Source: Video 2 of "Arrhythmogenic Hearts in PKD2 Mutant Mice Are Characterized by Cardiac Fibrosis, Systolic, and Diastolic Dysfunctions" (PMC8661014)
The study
The authors ask whether loss of Pkd2, the gene for polycystin-2 (a calcium-permeable cation channel mutated in polycystic kidney disease), affects the structure and function of the mouse heart. Alongside work on whole hearts, they study calcium and contraction in single cultured heart muscle cells.

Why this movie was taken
It is the knockdown half of a pair; Video 1 is the scrambled-shRNA control. A primary mouse myocyte was exposed for 48 hours to lentivirus carrying Pkd2 shRNA, then loaded with the calcium dye Fura-2AM (excited at 340 and 380 nm) and imaged at 37°C. Pseudocolour shows calcium: purple low, blue-green intermediate, yellow-red high. Single panel; the printed clock is in seconds and milliseconds, from 00.000 to 04.422 in the usable frames. No scale bar is visible in the two frames checked. The frames carry no treatment label, so the identification rests on file number and supplement order.

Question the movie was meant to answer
How does intracellular calcium behave over time in a myocyte treated with Pkd2 shRNA, and does the cell's outline or length change?

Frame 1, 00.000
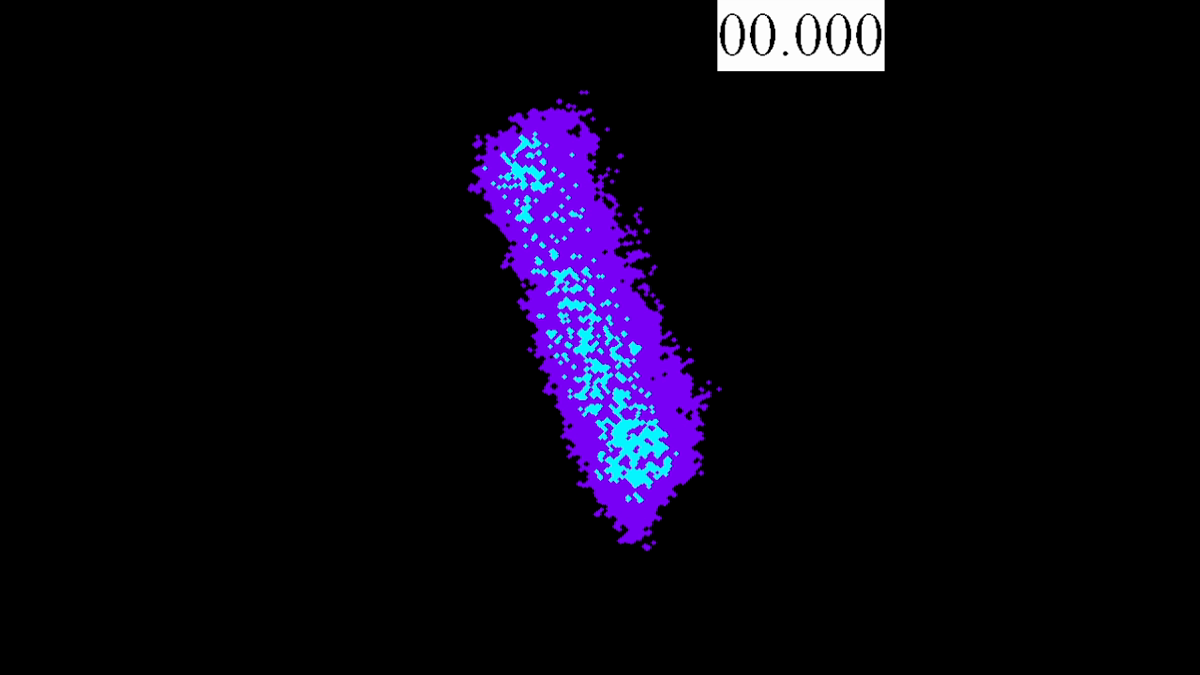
This is a single mouse heart muscle cell, a rod packed with myofibrils and sarcoplasmic reticulum (SR), the internal calcium store. Normally, depolarisation opens L-type calcium channels in the surface membrane and T-tubules. The small influx triggers ryanodine receptors to release much more calcium from the SR. That calcium binds troponin C, letting myosin pull on actin so the cell shortens; SERCA and the sodium-calcium exchanger then clear it, and the cell relaxes. Polycystin-2 is a calcium-permeable channel, reported in other work to reside largely in ER/SR membranes and to influence ryanodine receptor behaviour, so its loss could alter store content, release or clearance. The movie tests this by following Fura-2 in a cell given Pkd2 shRNA; the frame itself cannot show how much protein remains.

At the start the cell appears to be at rest: it is elongated, most of its cytoplasm reads low calcium, and no region reaches the high range. Intermediate readings form scattered patches along its core, densest near one end. These could be modest local differences in calcium, perhaps around nuclei or SR, but pixel noise near a colour threshold could also produce them. One frame cannot establish a diastolic level or whether the cell is beating.

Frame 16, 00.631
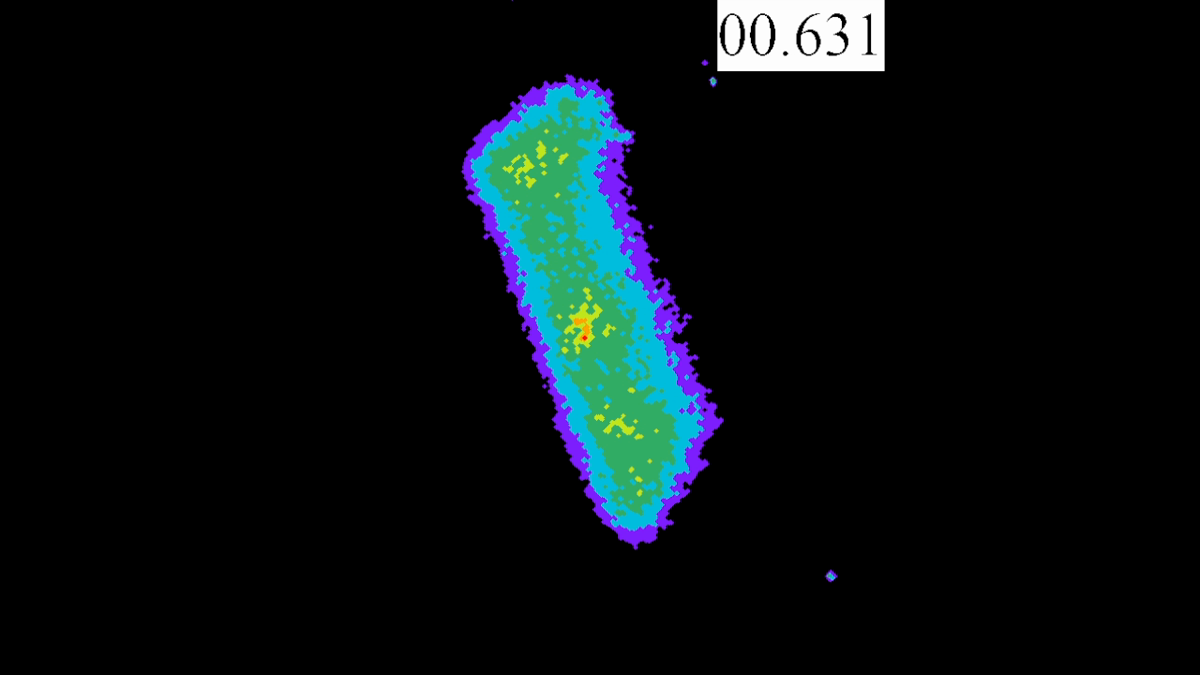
The myocyte has fired a calcium transient. Cytosolic calcium stayed low until at least 00.421, then rose through the whole cell by 00.631, reaching intermediate levels from end to end with a small high spot near mid-cell. A rise within about 210 ms, with no travelling front seen, fits an action potential opening L-type channels and triggering SR release at many sites together. A propagating wave, known in other myocytes to move at roughly 100 µm/s, would probably leave part of the cell still low, though a fast or multi-site wave is not excluded. Whether the cell was paced is not stated.

The resting patches changed position while calcium was low, so most were probably noise near threshold rather than fixed stores. The cell has not visibly shortened. Its fuller outline probably reflects dim edges crossing the display threshold, which makes length hard to judge. SR release clearly remains possible after Pkd2 shRNA, but its size needs the control.

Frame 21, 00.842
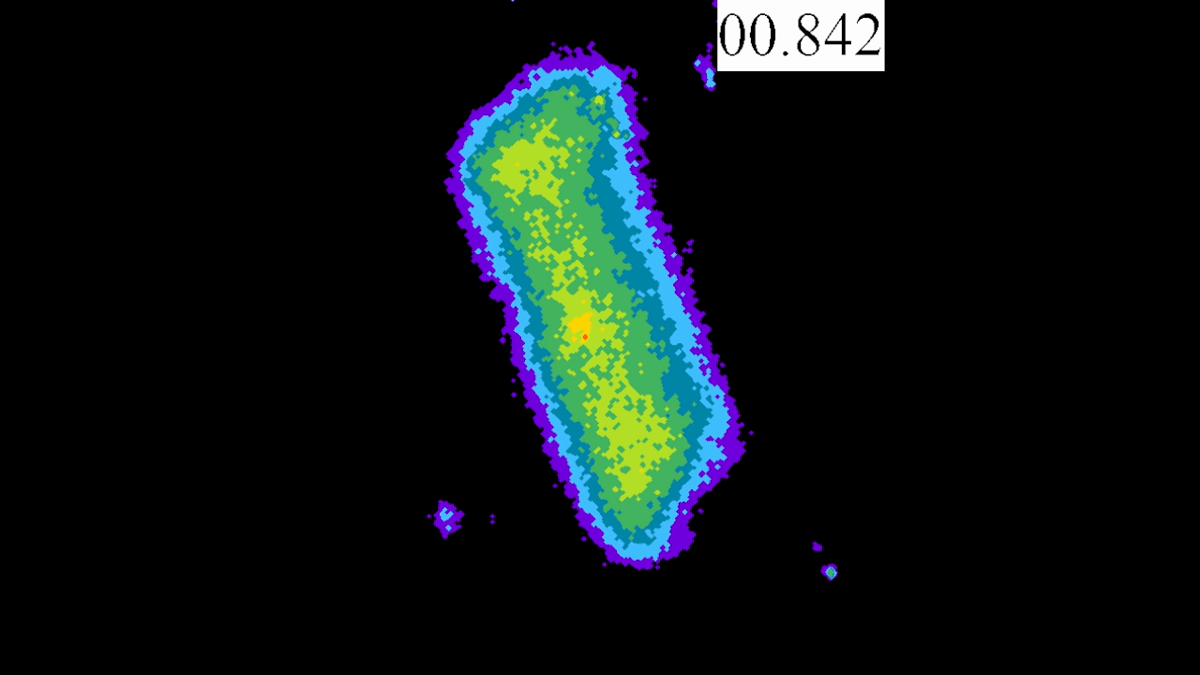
The myocyte's calcium is still climbing. Upper-intermediate readings, only small patches at 00.631, now form an almost continuous band along the core, with no front crossing the cell. Release, perhaps with continuing influx, therefore seems to be outpacing removal by SERCA and the sodium-calcium exchanger. In field-stimulated mouse myocytes at 37°C calcium usually peaks within tens of milliseconds (PMC3776741), so a rise spread over this interval would be slow. Prolonged release, weak clearance, a second activation between frames or dye buffering could explain it. Pkd2 loss is a poor first explanation, because the scrambled-shRNA cell in the companion recording climbs even more slowly.

The mid-cell high spot stays in place and still stands above its surroundings, perhaps a nuclear or organelle-rich region. The core pattern shows no clear shortening. The outline spreads even at both ends while more specks appear outside the cell, so a display or background shift may exaggerate the rise; this is not evidence of lengthening.

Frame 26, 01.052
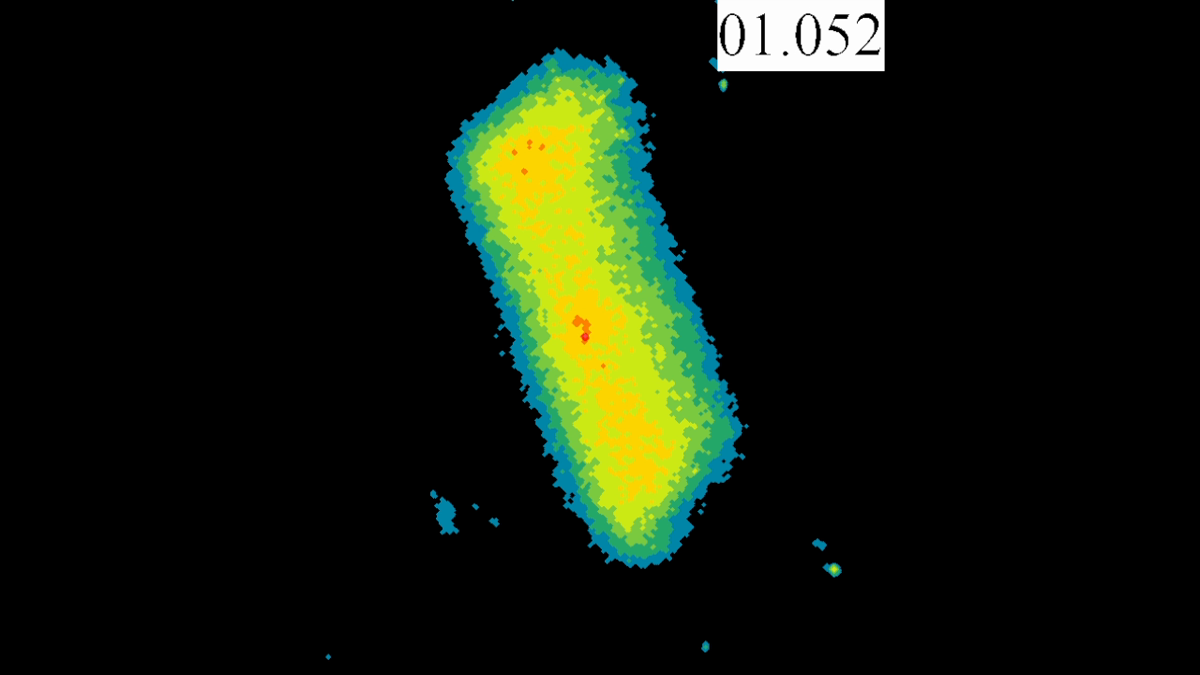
The myocyte's calcium is near its peak, but whether it is still rising is uncertain. All readings move up together: the core goes from upper-intermediate to high, and even the dimmest rim becomes intermediate. Yet the cell's internal pattern hardly changes: the areas at each step from rim to core are nearly the same as at 00.842, and the outline is no larger. A uniform extra rise in cytosolic calcium, with SR release or influx still ahead of SERCA and the sodium-calcium exchanger, could do this. So could a shift of the whole display scale, since specks outside the cell step up too. No front crosses the cell.

Calcium that stays high for more than 400 ms would be unusual for a single mouse beat at 37°C. Continued SR release, weak clearance or another beat between frames could sustain it. The graded rim also tracks probable cell thickness, suggesting that brightness contributes alongside calcium.

The core landmarks hold their spacing, so clear shortening is still absent despite the apparent calcium load; attachment, weak myofilament response or calcium buffering by Fura-2, which is known to interfere with contraction (PMC5136558), could explain this.

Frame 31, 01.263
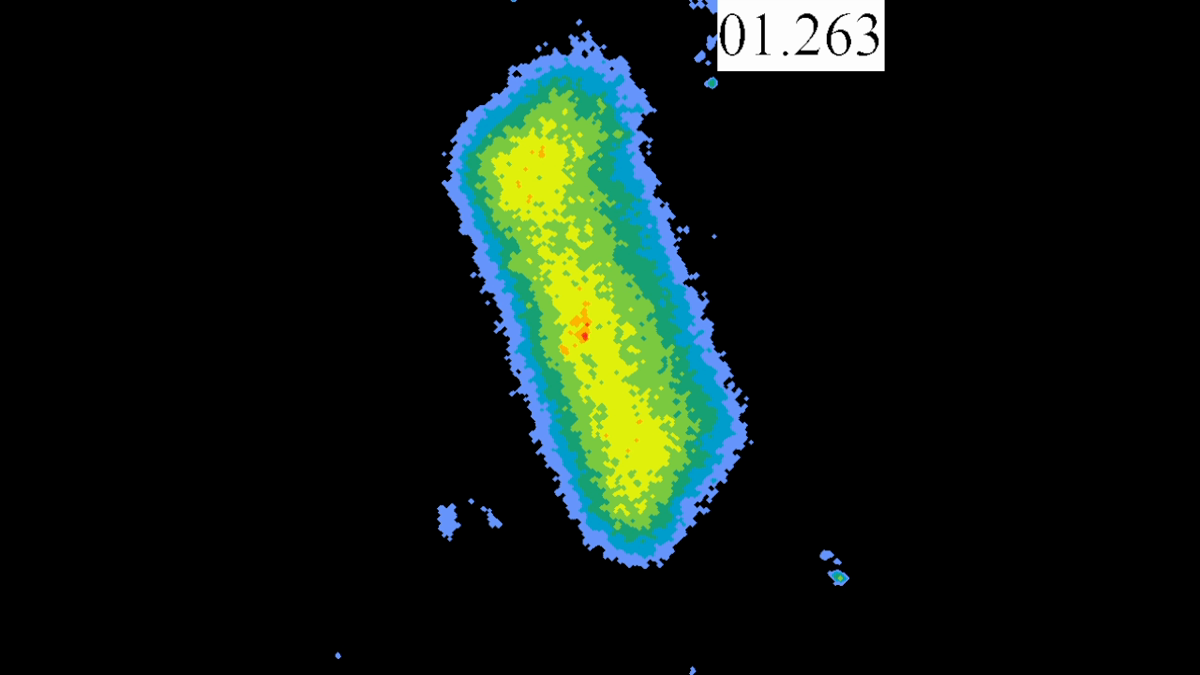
The myocyte's calcium is holding on a plateau, with release and influx roughly matched by removal through SERCA and the sodium-calcium exchanger. Readings drop by about one step along the core and margin, which could be the start of decline. But the specks outside the cell drop too, while the brightest steps cover slightly more of the core and the outline grows slightly, so a real fall is not established. Calcium is clearly well above rest more than 600 ms after the rise was first seen. That could reflect prolonged release, slow uptake or an unseen beat.

No part of the cell clears first and no front is visible. In rodent myocytes SERCA does most of the clearing, with the sodium-calcium exchanger exporting a smaller share, so a later decline should be spread along the cell.

The mid-cell spot has stayed in place, which favours a fixed nuclear or organelle-rich region over a spreading release event. The core and lower end also hold position, so neither shortening nor relaxation is evident; the wider rim is mostly a newly displayed low level.

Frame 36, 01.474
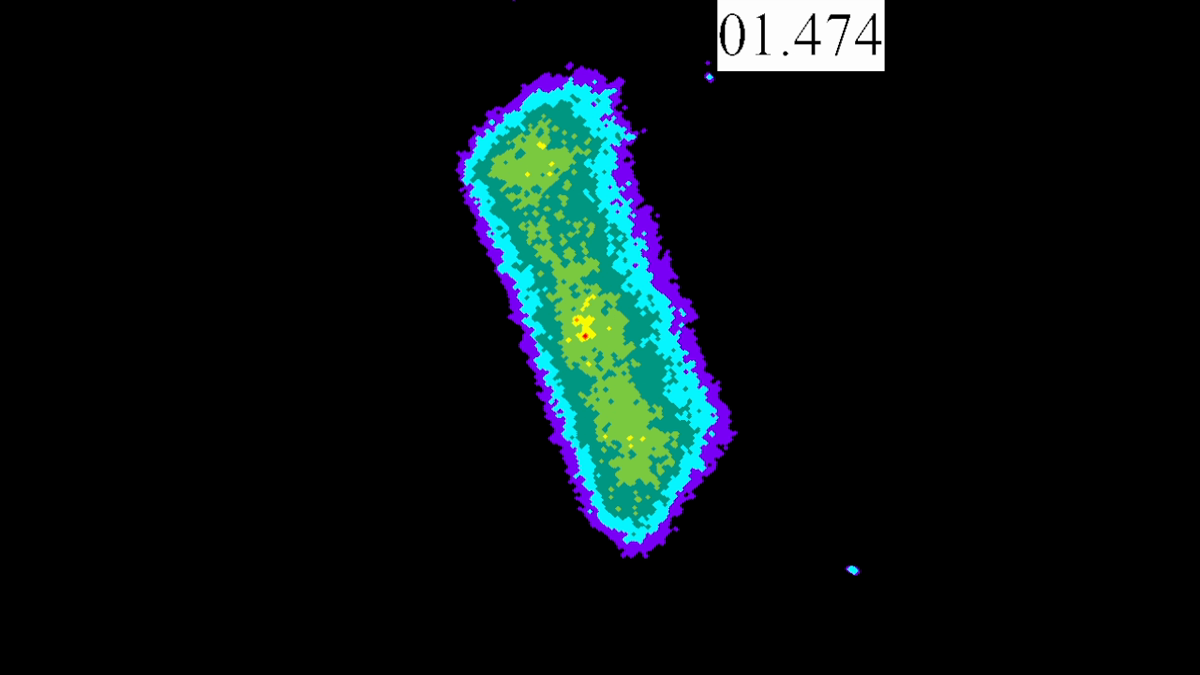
The myocyte is now clearly clearing calcium. The core falls from mostly high to intermediate and upper-intermediate readings, the margin falls to low, and the brightest core steps almost disappear, so the decline shows in the pattern as well as in the overall reading. The whole length drops together with no receding front, as expected if SERCA along the SR does most of the uptake and the sodium-calcium exchanger exports the rest. Yet the core remains above its resting level about 840 ms after the rise was first seen, which is long for one mouse beat at 37°C. Slow uptake, lingering release or an unseen beat remain possible.

The small mid-cell spot stays high in the same place. Nuclear calcium declines more slowly than cytosolic calcium in rat ventricular myocytes (PMC6373492), so a nucleus is one guess; uneven dye is another.

Specks outside the cell also fade, so display or background probably exaggerates the fall. The outline shrinks on all sides while core landmarks barely move, which suggests dim edges dropping below threshold, not contraction.

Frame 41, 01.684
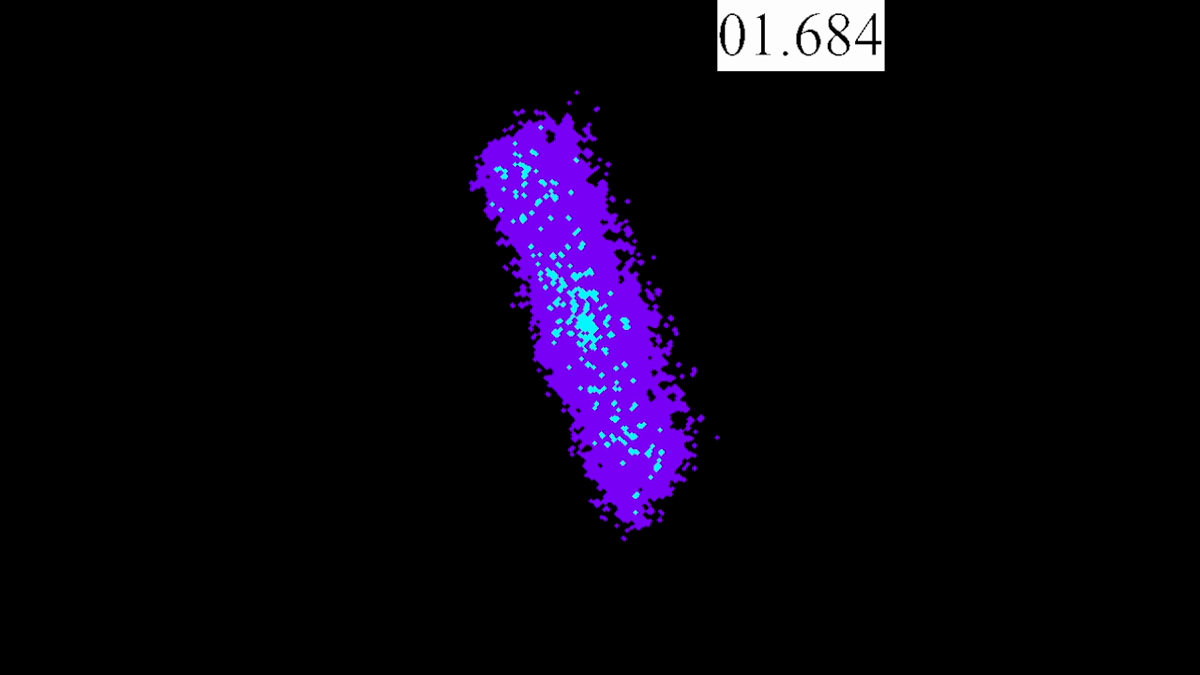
The myocyte has cleared most of its calcium and is back near the low, patchy state it showed at the start, so the transient lasted between about 0.84 and 1.26 s. Nearly the whole core falls from intermediate and upper-intermediate to low within 210 ms, with no receding front, as expected of SERCA working along the SR with help from the sodium-calcium exchanger.

The timing is odd: calcium held high, began to fall, then dropped abruptly, whereas pump-driven decay is usually fastest while calcium is high. This weakens slow uptake as the main reason for the long plateau. Release or influx that persisted and then stopped, or repeated beats sampled too sparsely, fits better. The specks outside the cell vanish too, so a display or background shift may steepen the drop.

Mid-cell keeps the densest intermediate readings, again suggesting a fixed feature. The ragged, smaller outline is probably dim edges falling below threshold; relaxation should lengthen the cell, not shrink it on every side.

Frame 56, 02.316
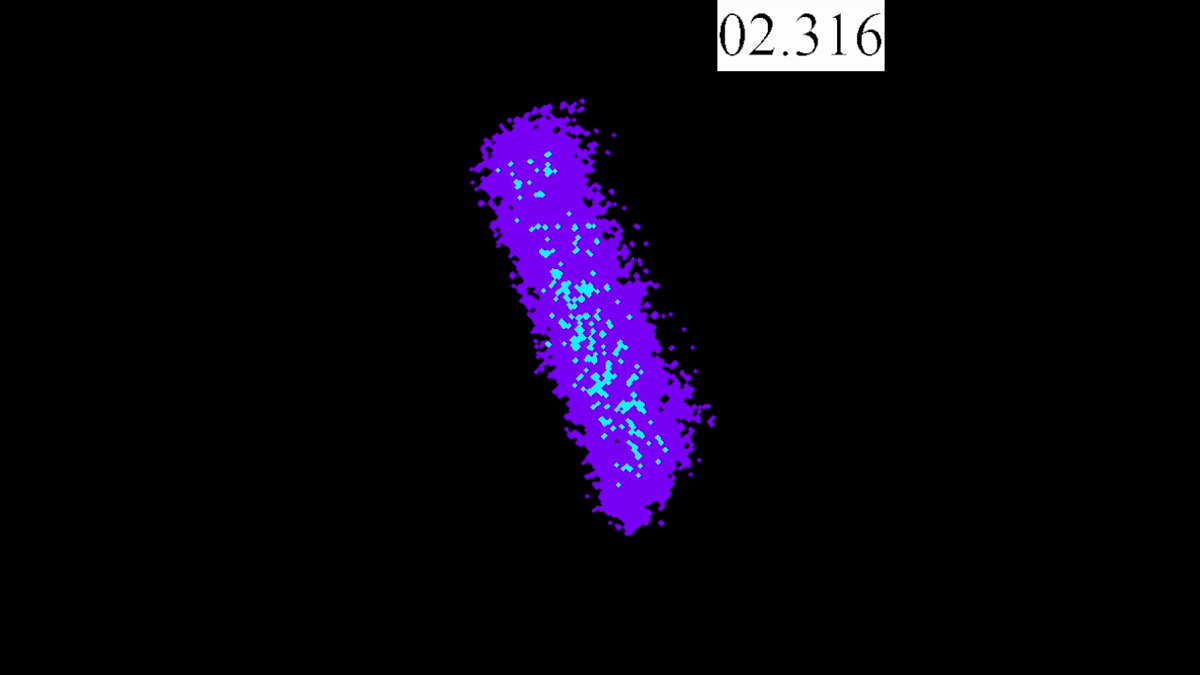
The myocyte is resting in diastole: over about 630 ms, calcium stays low along its whole length, with only scattered intermediate readings in the core. SERCA and the sodium-calcium exchanger are presumably balancing leak from the SR and entry across the surface membrane, while ryanodine receptors stay mostly closed. So this Pkd2-shRNA cell can bring calcium back down and hold it there, although the display cannot give a true diastolic level.

Intermediate patches thicken along the core at 02.105 and thin again by 02.316. Small spontaneous releases could do this, but so could threshold flicker, so I would not call it an event. The quiet period also makes continuous fast beating a less likely cause of the earlier plateau; a short burst or one prolonged release remains possible.

The mid-cell cluster is now less distinct from patches nearer the lower end, which weakens the case for a nucleus there. The cell ends hold position within their ragged margin, so no length change is evident.

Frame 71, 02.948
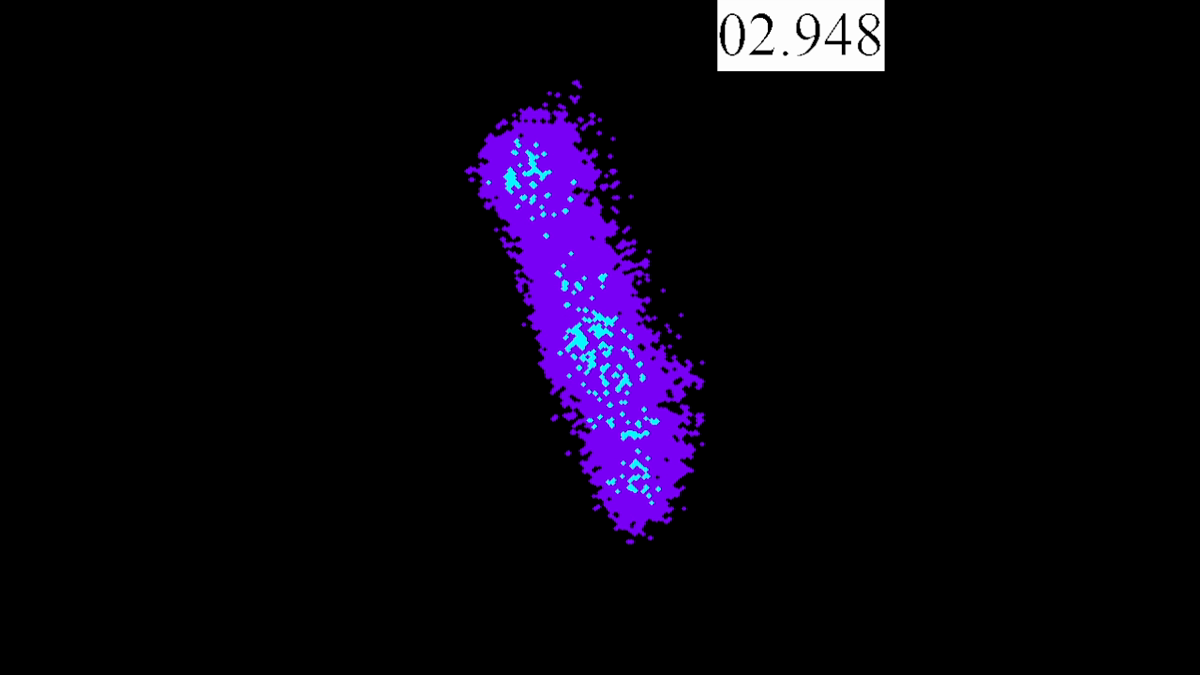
The myocyte remains in diastole. Its calcium has now stayed low for about 1.26 s, longer than the transient itself, so SERCA and the sodium-calcium exchanger are probably still matching SR leak and surface entry. Intermediate patches thicken along the core at 02.527, then thin by 02.948; this matches the earlier flicker and is not an event.

No second transient like the first has appeared more than 2.3 s after that one began. Regular pacing at 0.5 Hz or faster with every stimulus captured is therefore unlikely, leaving slower pacing, missed capture or a spontaneous beat. No wave crosses the resting cell either, so there is no sign of the SR overload that drives waves in other myocytes, although brief sparks would escape this sampling.

Mid-cell again holds the densest patches, so my last note discounted a fixed feature there too readily; a nucleus is still only a guess. The ends shift only within their ragged margin, showing no length change.

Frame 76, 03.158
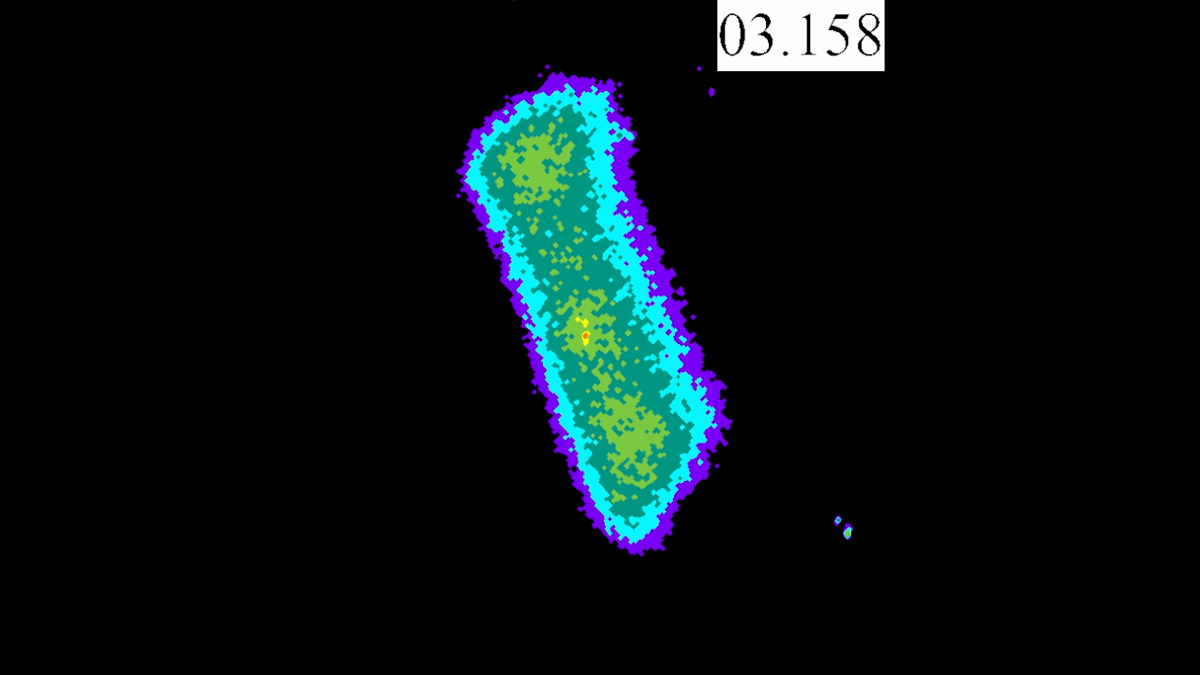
The myocyte has fired a second calcium transient. After at least 1.26 s of rest, the whole cell rises within 210 ms from low to intermediate readings, with upper-intermediate patches along the core. No front is visible, again favouring an action potential that opens L-type channels and triggers SR release at many sites, though a fast wave is not excluded. The two onsets lie about 2.3 to 2.7 s apart, close to 0.4 Hz, but two events cannot separate slow pacing from spontaneous beating.

The early level resembles that at 00.631, so SERCA has probably refilled the SR enough to support another release after Pkd2 shRNA. The small high spot returns at mid-cell, strengthening the case for a fixed feature.

Specks outside the cell reappear too, so a display or background shift probably adds to the rise. The core landmarks hold position while the outline fills out on all sides, so shortening is still not evident.

